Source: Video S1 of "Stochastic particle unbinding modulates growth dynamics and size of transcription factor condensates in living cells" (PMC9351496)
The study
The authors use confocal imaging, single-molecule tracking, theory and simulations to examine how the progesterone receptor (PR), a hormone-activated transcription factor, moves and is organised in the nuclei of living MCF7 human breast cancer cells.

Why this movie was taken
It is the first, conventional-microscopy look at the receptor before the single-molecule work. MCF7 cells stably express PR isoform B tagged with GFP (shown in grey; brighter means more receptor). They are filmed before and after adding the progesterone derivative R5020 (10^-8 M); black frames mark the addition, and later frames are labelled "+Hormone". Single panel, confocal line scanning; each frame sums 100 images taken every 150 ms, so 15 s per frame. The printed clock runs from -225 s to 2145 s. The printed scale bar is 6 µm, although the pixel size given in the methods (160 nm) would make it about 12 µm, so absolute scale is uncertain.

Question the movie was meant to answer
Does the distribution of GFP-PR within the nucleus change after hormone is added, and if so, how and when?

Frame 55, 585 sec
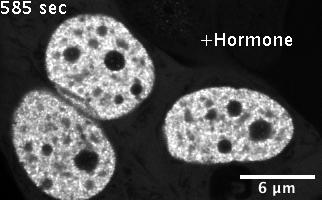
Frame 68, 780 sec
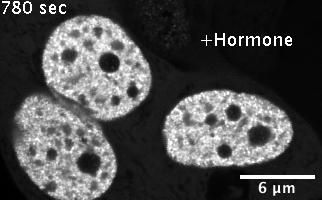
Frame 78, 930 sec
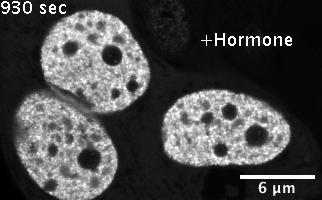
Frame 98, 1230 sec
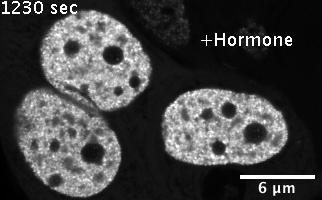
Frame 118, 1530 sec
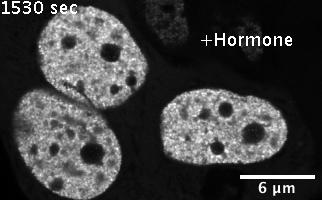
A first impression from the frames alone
GFP-PR is punctate in nuclei with very little receptor, so clustering seems not to need a high receptor level. Seen: the neighbouring nuclei are many-fold dimmer than the three bright ones, yet once detectable they already look punctate with dark probable nucleoli. The first shows foci from about 375 s, close to when the bright nuclei are strengthening theirs. Established: a simple one-component phase separation needs a saturation concentration, and below it no droplets form. Inference: if these nuclei are in focus and truly dim, focus formation across such a range fits nucleation on limited chromatin sites, or help from coactivators or untagged endogenous PR, better than a simple concentration threshold for GFP-PR. Noise in dim pixels could imitate puncta, which is the main weakness.

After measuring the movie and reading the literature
Receptor clusters also form in very dim nuclei
In one movie, all three dim neighbouring nuclei, several times fainter than the three bright ones, show receptor texture above estimated noise after hormone, so a high level of the tagged receptor is not needed for clustering, but what seeds the clusters was not tested.

Does a steroid receptor gather into spots because there is enough of it, or because places in the nucleus capture it? This movie holds a chance comparison: three bright nuclei and three faint neighbours.

First, what is missing. No test here identifies what seeds the spots: there is no stain for total receptor, no concentration scale and no second movie. No faint nucleus could be measured before hormone, and only one of the three can be followed from the start.

What is seen: 3 of 3 faint nuclei are punctate. Their fine variation is roughly three to five times calibrated noise and recurs between consecutive 15-s frames: 35/35 pairs late in the first, 25/25 in the second, 13/13 in the third. Recurrence is not enough alone, because cytoplasm also recurs (11/11 and 10/11 pairs), perhaps through compression or real structure; amplitude separates them, about 2 grey levels against 0.5-0.9 at equal brightness. The earliest frames, 36-45, are the weakest evidence.

The faint nuclei are about 27-fold dimmer at first and 5-6-fold later if the display is linear; with other gammas the late figure runs from 3 to 24. Their relative contrast exceeds that of bright nuclei at every gamma tried, the opposite of what out-of-focus blur would give.

The first faint nucleus gains texture at 345-375 s, about a minute after the bright right nucleus. From frame 62 to 158 it brightens from 20 to 31 while its surrounding cytoplasm falls from 13 to 6. I infer nuclear import in this cell. Against it, a nearby cytoplasm patch stays flat in frames 41-77, and movement adds to the earliest change. The other two appear later, about 900-2000 s, and may partly move into plane.

So a high GFP-PR level is not needed in these cells. That chromatin sites or coactivators set clustering remains an inference: untagged PR in MCF7 (established knowledge) or a lower threshold would explain it as well. Faint nuclei have only weakly positive skew, so chromatin exclusion may contribute to the texture.

All four main figures and Fig. S2 were viewed; none plots foci against receptor level. The nearest paper opened, PMC7268505, already shows low-level GFP-GR foci in U2OS but not S2 cells, with chromatin as nucleation centres; PMC9841400 shows AR foci do rise with level. What remains new is PR-B, with faint and bright nuclei in one field. Measuring foci against total PR in many cells would settle it.

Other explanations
Shot noise or compression: amplitude is 2.6-3 times calibrated noise in dim 1 and about 4-5 times in dim 2 and 3. Compression is visible in the earliest frames and may give the recurrence seen in cytoplasm; 10%, highest for frames 36-45.
Bright nuclei out of focus: predicts lower contrast, found higher; edge widths were 2-3.4 px against 3-11 px, a rough test with hand-placed lines in one dim nucleus. 5% for dim 1; dim 2 and 3 may partly have moved into plane.
Threshold phase separation with the threshold below the dim level, or total PR including untagged PR above threshold: not excluded; 45%.
Chromatin exclusion texture rather than foci: bright nuclei before hormone also recur (0.71-0.76) but with skew -0.79 and recurring contrast 0.031. Dim nuclei have skew only weakly positive, +0.11 to +0.56, and +0.11 to +0.13 late, so exclusion may contribute; 15% as main cause.

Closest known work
Nearest: PMC7268505 (opened by passages). GFP-GR foci form at levels like endogenous receptor; U2OS cells with low GFP-GR still form foci while S2 cells with similar levels do not; foci return to similar positions and need chromatin. Same conclusion in a sister receptor, with stronger mechanism. Left as new: the same point for PR-B in MCF7, with dim and bright nuclei in one field followed through rising nuclear signal.
PMC9841400 (opened by passages): endogenous AR forms foci; share of cells with foci rises with transfected AR and plateaus at about 5.5 uM, which speaks against level being irrelevant; MED1 gives AR droplets below 0.03 uM.
PMC11506798 (opened by passages): AR foci review; lists Arnett-Mansfield 2007 on ligand-dependent PR foci (title only, not opened).
PMC6179222 (opened by passages): aggregated subnuclear pattern of PR in patient tumours.

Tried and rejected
Withdrawn: that dim contrast falls as the nucleus fills (0.16 to 0.13). Without background subtraction it is flat (0.130 to 0.128), so it depends on the assumed offset.
Coarse-filter correlation was 0.90 for bright nuclei before hormone, dominated by nucleoli; replaced by nucleoplasm masks.
Recurrence was dropped as a sufficient test because cytoplasm passes it too.
A black hole at x 178-205 in frames 19-31 was not used as the empty nucleus: it resembles a vacuole and leaves the field as the textured area appears.
Fixed boxes drift in frames 1-40. Absolute concentration and focus size were not attempted.

